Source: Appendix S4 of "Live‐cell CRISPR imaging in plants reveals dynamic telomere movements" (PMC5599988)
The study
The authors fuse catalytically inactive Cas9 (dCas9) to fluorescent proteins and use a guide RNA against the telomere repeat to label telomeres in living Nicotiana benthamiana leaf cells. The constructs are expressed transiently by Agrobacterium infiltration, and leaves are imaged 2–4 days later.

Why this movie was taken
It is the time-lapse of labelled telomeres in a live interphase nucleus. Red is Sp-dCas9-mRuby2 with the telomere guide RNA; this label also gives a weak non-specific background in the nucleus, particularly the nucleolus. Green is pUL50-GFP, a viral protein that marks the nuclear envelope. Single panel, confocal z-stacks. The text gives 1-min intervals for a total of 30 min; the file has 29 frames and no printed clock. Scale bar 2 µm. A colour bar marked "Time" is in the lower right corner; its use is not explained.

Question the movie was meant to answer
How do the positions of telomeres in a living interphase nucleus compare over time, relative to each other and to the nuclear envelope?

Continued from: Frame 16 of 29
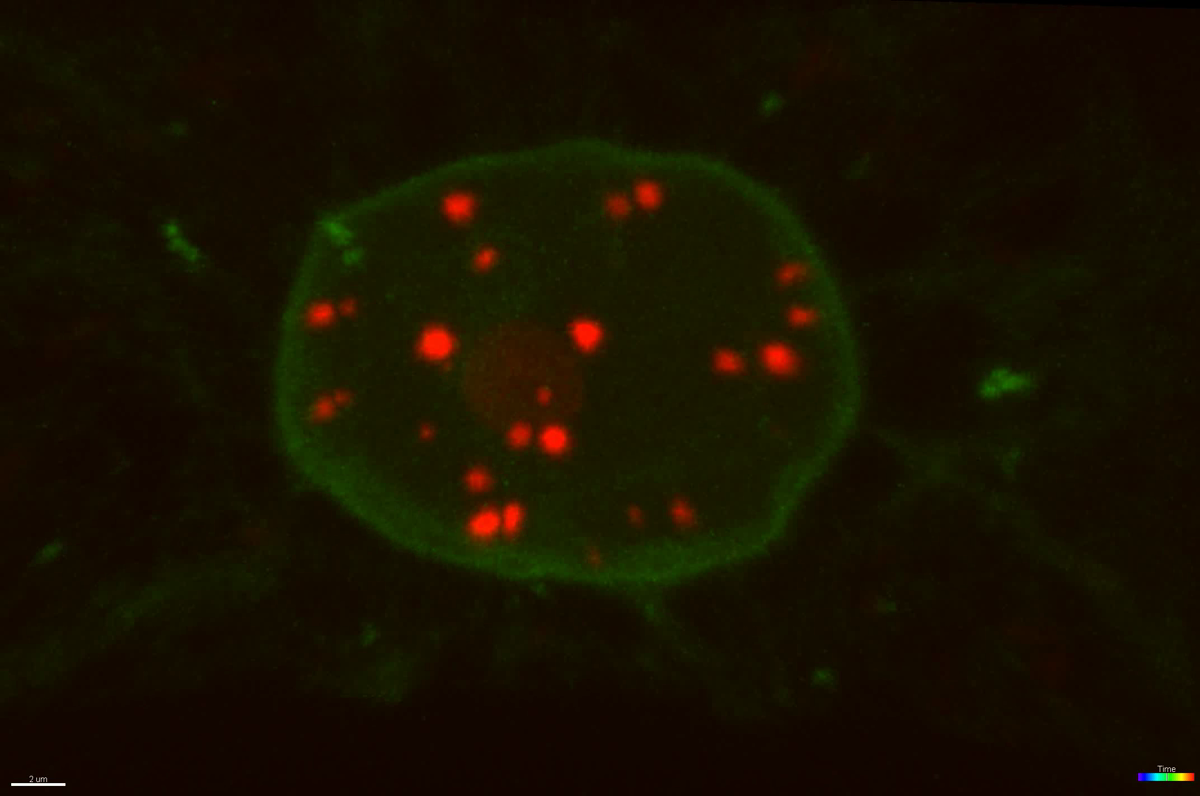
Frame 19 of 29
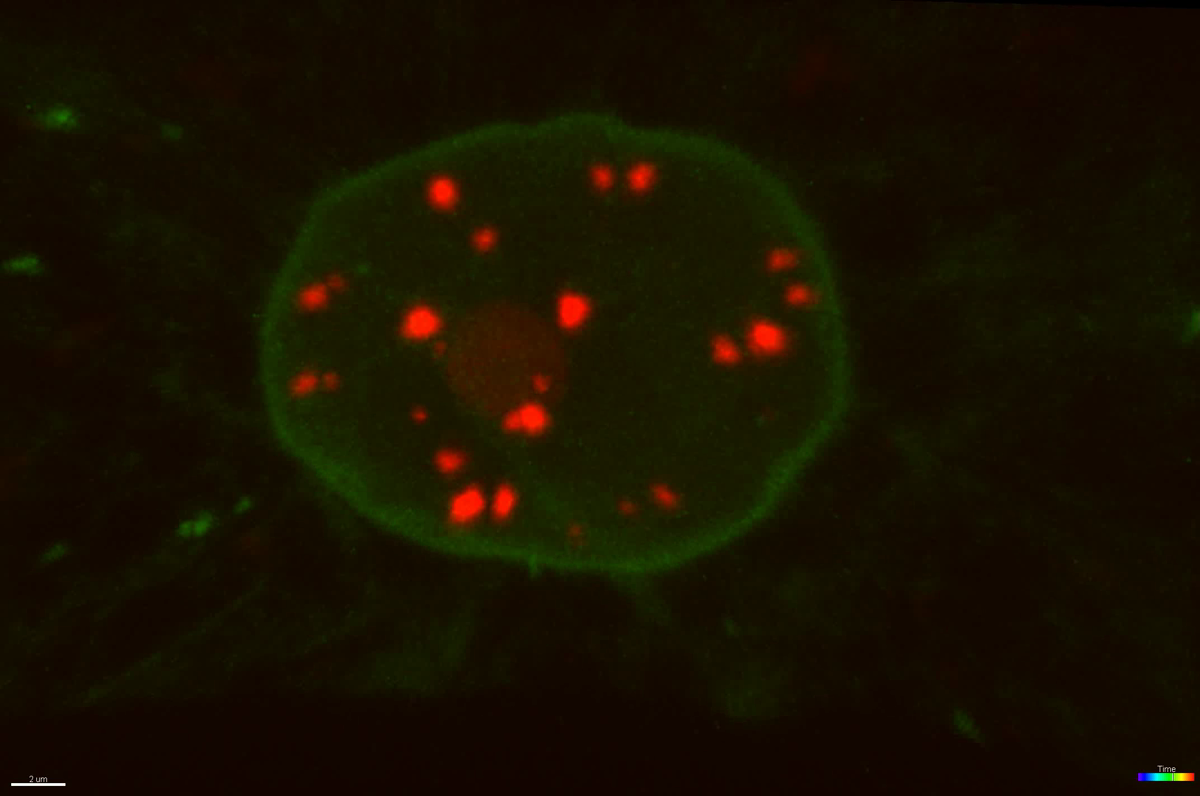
The nucleus is being moved within the cell and probably tilts back a little, and two telomere foci meet again at the nucleolar edge. After a slow first minute, it shifts about 0.4 µm in each of the next two, carrying envelope, nucleolus and telomeres the same way. One GFP-bright cytoplasmic patch stays within about 0.3 µm of its place throughout, so stage drift is again a poor explanation; cytoplasmic flow or pulling on the envelope is likelier.

The broad rim on one side thins and the short axis widens slightly, as expected if the earlier tilt or squeeze eases. The nucleolus moves about 1.1 µm, but the small telomeres over or beside it only about 0.5 µm, so depth differences probably contribute.

The nucleolar partners stay 1.1–1.4 µm apart for two minutes, then close to about 0.8 µm and overlap. They were 2.5 µm apart earlier, but because they lie at different depths a tilting nucleus can bring their images together without the telomeres meeting. Tethered wandering may add to this. All major foci keep their neighbourhoods. Foci and nucleolus brighten together again in the last minute, so this is another change in detection rather than in labelling.

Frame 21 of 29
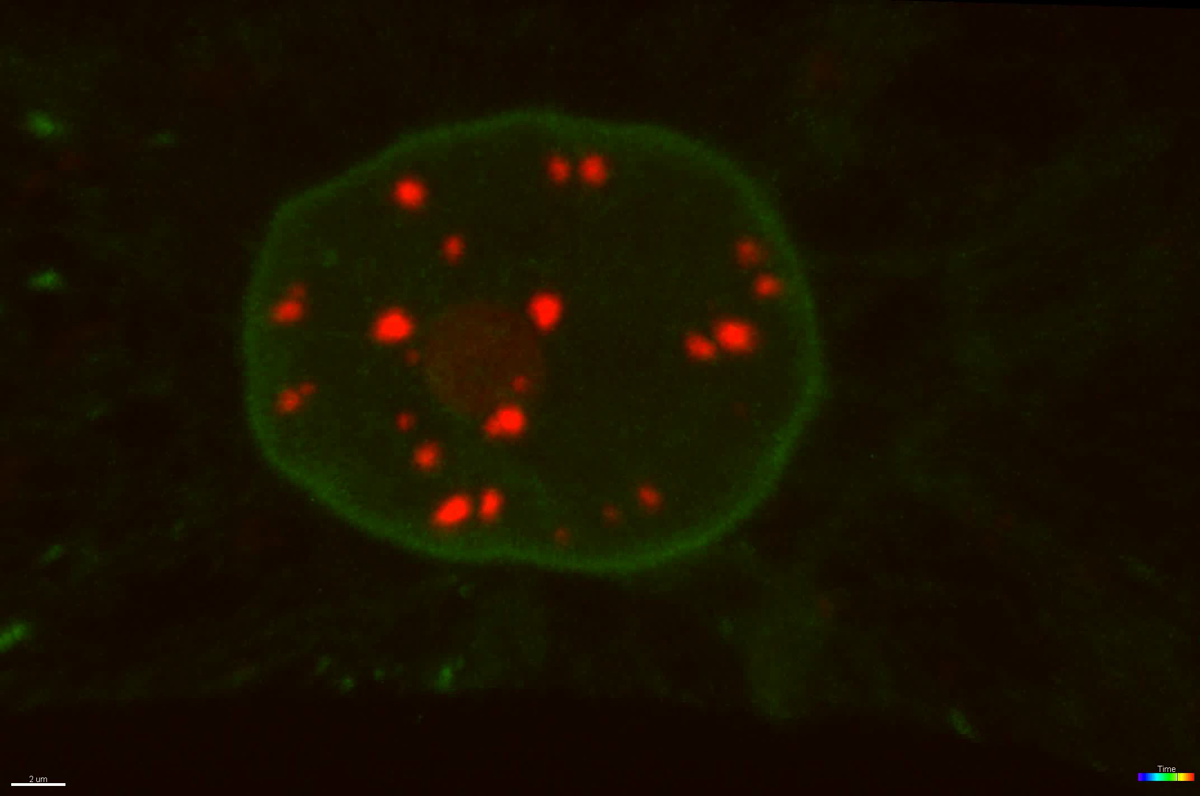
The nucleus rotates within the cell and carries its telomeres around with it. It travels about 0.9 µm overall, slowly in the first minute and faster in the second, when most of the turn occurs. Telomeres along one long side move 1.2–1.8 µm, but those opposite only about 0.5 µm. At the two ends, telomeres shift in opposite directions. This fits an in-plane turn of roughly 3–5°, and the envelope's blunt corner moves with them. One GFP-bright cytoplasmic patch barely moves, arguing against stage drift. Force from the cytoplasm or cytoskeleton is likelier, though neither source is visible here.

Two close pairs at one end swivel about 25–35°, starting before the main turn, and another neighbouring pair closes from 2.0 to 1.5 µm. In-plane rotation cannot explain these; local chromatin motion or tilt could. The nucleolar partners still overlap at about 0.7 µm, so their reunion lasts at least two minutes. Neighbourhoods persist, consistent with telomeres being held in a chromatin mass that turns with its envelope.

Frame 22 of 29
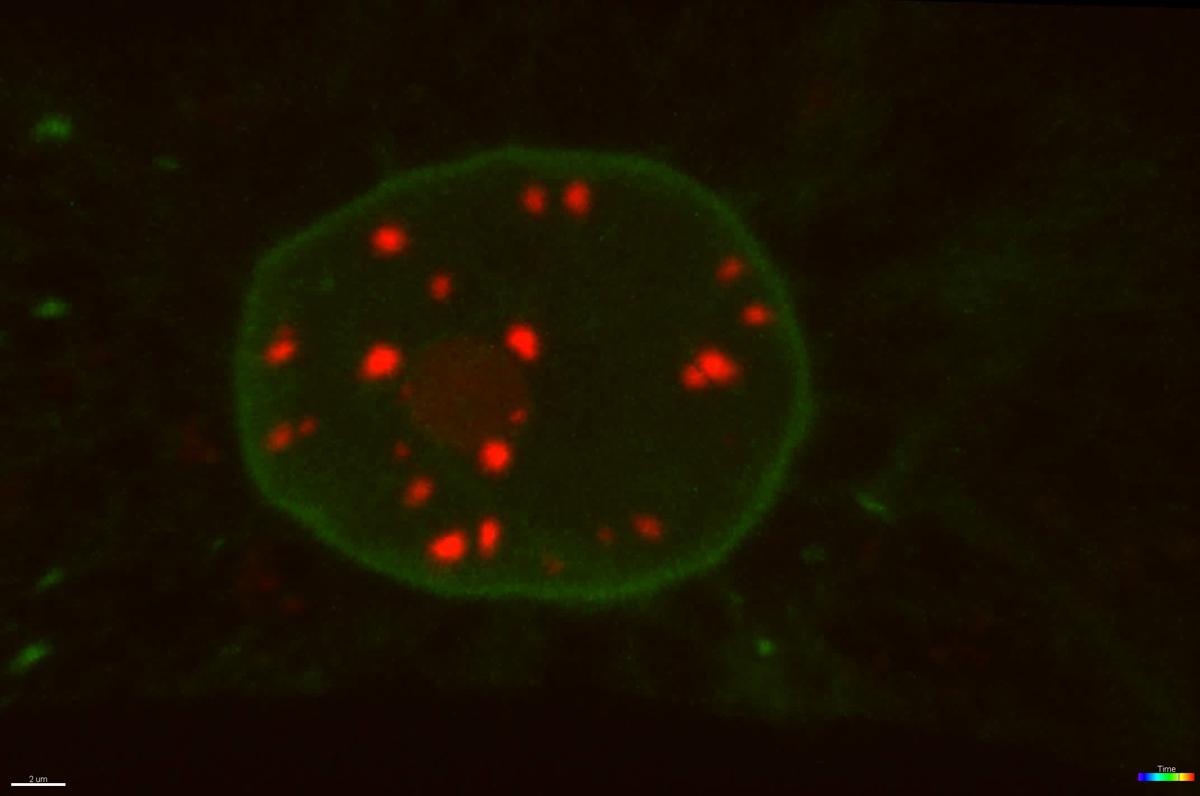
The nucleus makes its largest one-minute move so far, about 1.3 µm, and turns by roughly 2° with its telomeres. The envelope and nucleolus go with them; telomeres on the two long sides share the main shift but differ sideways, as expected from an in-plane turn. Several GFP-bright cytoplasmic patches travel about 1 µm much the same way, while one moves only about 0.3 µm. The outer edge of the labelled cytoplasm, toward which the nucleus moves, stays within about 0.1 µm. Bulk flow of cytoplasm that carries the nucleus therefore fits better than drift of the tissue.

The two nucleolar partners, already overlapping, now appear as one round focus. The authors' 3D tracking of this nucleus shows the larger passing in front of the smaller, so their images align without the telomeres fusing. Near the envelope, one pair opens from about 1.5 to 1.9 µm, while an adjacent pair closes from about 1.3 to 0.9 µm. The envelope keeps nearly the same dimensions, so general swelling or squeezing is unlikely; local chromatin motion or slight tilt fits better. Neighbourhoods persist even during this fast move.

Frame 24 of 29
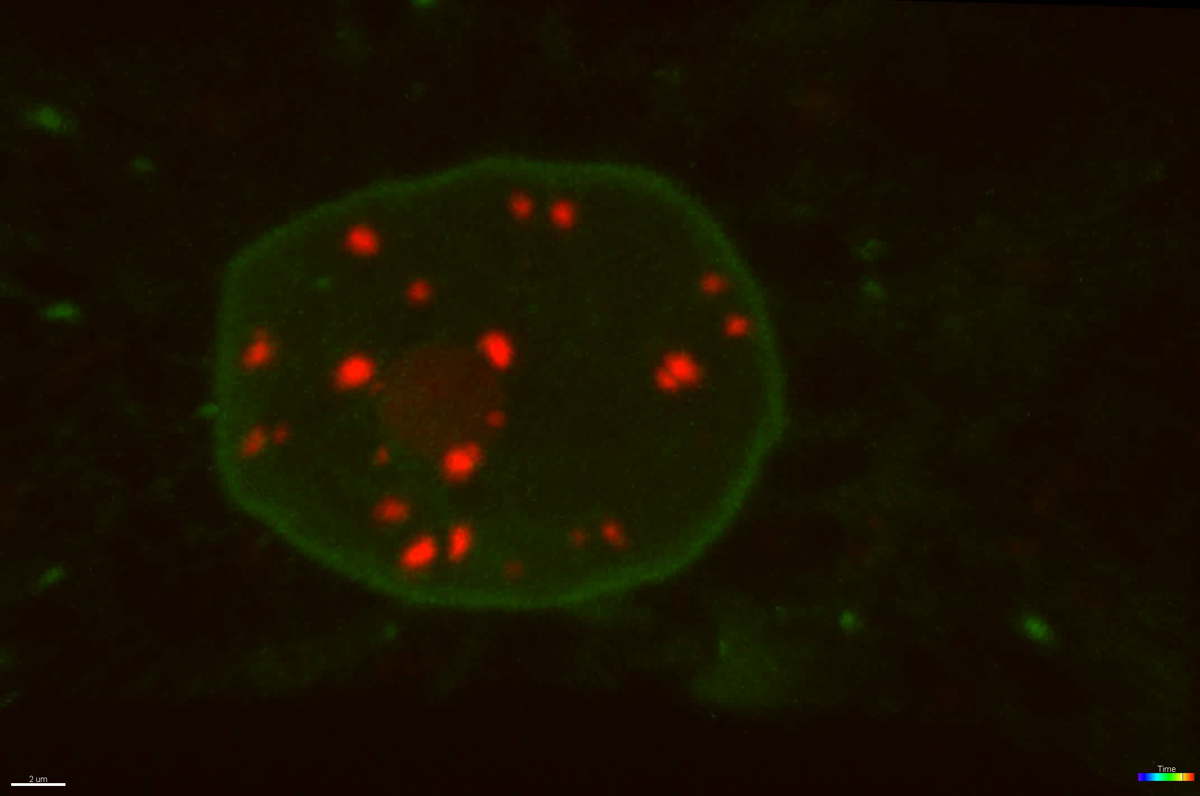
The nucleus keeps moving but slows, by about 0.6 µm in the first minute and 0.4 µm in the second, with telomeres, nucleolus and envelope travelling together. Telomeres along one long side, this time the opposite one, tend to move farther, about 1.2 against 0.8 µm. This fits an in-plane turn of only about one degree, back against the preceding rotation. Individual telomeres range from 0.5 to 1.5 µm, so tilt or local motion is also needed. Two GFP-bright cytoplasmic patches beyond one end stay within about 0.5 µm of their places, so stage drift cannot explain most of this. Forces in the cytoplasm are likelier, and that end of the envelope becomes flatter between sharper corners, as if locally pulled or pressed.

The nucleolar partners begin to separate again: a small shoulder emerges from their single focus, now on the other side of the larger one, and lies roughly 0.6 µm away. Their merged appearance was therefore overlap as one passed the other, not lasting fusion. Another pair nearer the envelope closes further, from about 0.9 to 0.7 µm, while two large telomere foci by the envelope hold at 1.6 µm. These differences fit tilt with some tethered local motion; neighbourhoods persist.

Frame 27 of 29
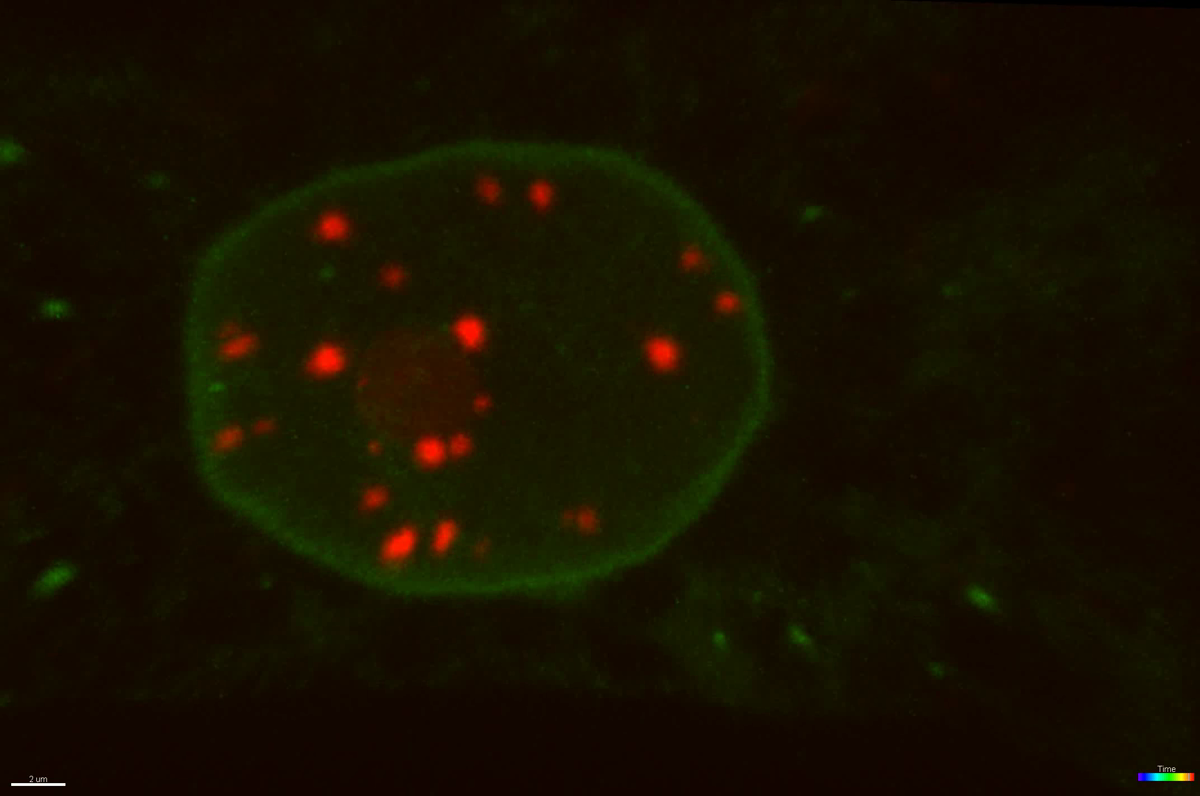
The nucleus continues to shift and wobbles in its plane, while two telomere pairs show opposite fates in projection: one separates and one merges. Telomeres and nucleolus move about 0.9 µm together. They first turn about one degree one way, then nearly 3° the other over the next two minutes, a net turn of 1–2°. One GFP-bright cytoplasmic patch stays within 0.3 µm and others move in different directions, so forces within the cell remain likelier than stage drift. The flattened end of the envelope rounds out and the long axis lengthens by about 0.5 µm, as if local pressure or pulling eases.

The nucleolar partners stay about 0.7–0.8 µm apart for a minute, then part to about 1.1 µm as two foci, confirming that they had not fused. Meanwhile, the pair last seen 0.7 µm apart becomes one round focus, and a dim pair by the envelope closes from 1.3 to 0.7 µm. Small telomeres around the nucleolus lag behind it again. The 3D tracking of this nucleus places one member of both bright pairs in front of the other, and each front member moves ahead in the same direction. A roll therefore probably explains most of both changes, with tethered chromatin motion adding to it. Neighbourhoods persist.

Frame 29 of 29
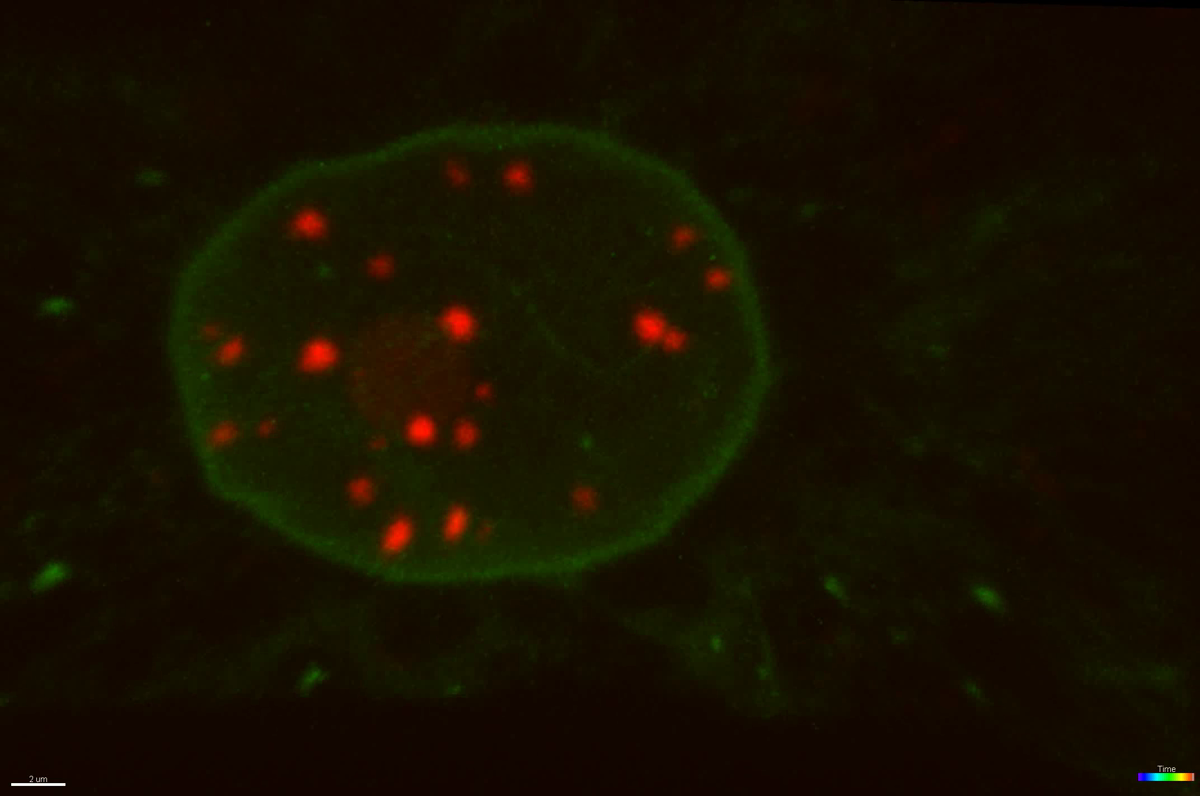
The nucleus rotates within the cell by roughly 3°, and pairs of telomeres that had closed up separate again. Telomeres at one end move about 1 µm while those at the other move 0.2–0.3 µm, and the envelope turns with them. At least four GFP-bright cytoplasmic patches stay within about 0.3 µm, so stage drift is a poor explanation; cytoplasmic or cytoskeletal force is likelier.

The focus that had become round reopens gradually into a large and a small telomere focus about 1.0 µm apart, with the small one now on the other side, so they passed each other in projection rather than fusing. The nucleolar partners part further, from about 1.1 to 1.7 µm, while the dim pair near the envelope becomes one faint focus. Two other pairs near the envelope open by 0.4–0.6 µm. In-plane turning cannot change spacings, leaving tilt or tethered chromatin motion.

Across the movie, telomeres keep their neighbourhoods relative to each other and the envelope while the whole nucleus shifts, turns and rolls. Much of the change in spacing follows one shared pattern, with some telomeres leading and others lagging, as expected from their different depths in a rolling nucleus. Smaller local motion remains, probably tethered chromatin wandering.

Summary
Each bright focus is one or more telomere repeat arrays, marked by guide-RNA-directed dCas9-mRuby2 inside an envelope marked by pUL50-GFP. Chromatin links the telomeres to one another and to the nuclear body, so they travel with the nucleus while their apparent spacing varies. In the first 15 min (frames 1–16) the nucleus drifts back and forth and rocks, ending about 1.4 µm from its start with little net in-plane turn. From 15 to 28 min (frames 16–29) it moves about 3.7 µm, turns in-plane by roughly 8° with reversals, and probably rolls, carrying nucleolus and telomeres along. The outer edge of the labelled cytoplasm stays within about 0.2 µm during the largest one-minute jumps (frames 3–4, 9–10 and 21–22), and several patches stay put later. Forces or flow within the cell are therefore likelier than drift. The nucleolar partners part to 2.5 µm (9 min), merge in projection (21 min) and part again to 1.7 µm (28 min). The envelope stays continuous, with only small local shape changes. The mRuby2 signal fades steadily except for joint upward steps at frames 16 and 19, so brightness changes do not report binding.

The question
The movie answers this partly. Telomeres keep their overall arrangement for 28 min: those near the envelope outline remain there, interior ones remain interior, and no major focus crosses the nucleus (compare frames 1, 16 and 29). Two large telomere foci flanking the nucleolus stay 5.2–5.7 µm apart. Close neighbours are less constant, changing spacing by several tenths of a micrometre to about 2 µm (frames 5, 10, 22 and 29). Most displacement belongs to the whole nucleus: shift, in-plane turn and, probably, roll. Allowing for all three leaves roughly 0.2 µm per telomere, which includes measurement error. True local motion is therefore probably small on this time scale, but a projection cannot fix it. Other time-lapses of *N. benthamiana* nuclei, tracked in 3D and rigidly registered, still report random telomere movement [PMC7468473]. Apparent contact with the envelope or another telomere lacks depth information here.

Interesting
1. Three pairs reverse order between frames 16 and 29: the nucleolar pair, one near one end and one near the other. Relative displacements are about 3, 3 and 2 µm. In the first two the larger focus leads; in the third the smaller does. The authors' 3D tracking of this nucleus (Appendix S6) draws the leading member in front each time. This is what a roll, probably of ten degrees or more, would produce, rather than telomeres passing through one another's territory. Fairly sure of the roll, unsure of its angle because the nucleus's depth is not shown; 3D coordinates after rigid-body correction would give it.

2. The nucleus moves and turns mainly in the second half. Actin–myosin pulling or cytoplasmic flow could do this, perhaps as a response to imaging or infiltration; in Arabidopsis, envelope bridges recruit myosin XI-i to move nuclei [PMC4765795]. Fairly sure of the motion, unsure of its cause. Test with latrunculin, myosin XI-i knockdown, lower light and a fixed cell-wall marker.

3. About two dozen foci of unequal brightness represent perhaps 76 chromosome ends. Aptamer-amplified dCas9 labelling shows up to 1.7 times as many foci as dCas9-GFP in this species, and still only about three quarters of those seen by FISH [PMC7468473]. Missed telomeres are therefore probably part of the answer, with clustering also possible. Unequal brightness could also reflect array length or dCas9 occupancy. Moderate confidence; test with 3D telomere FISH plus chromosome-specific probes.

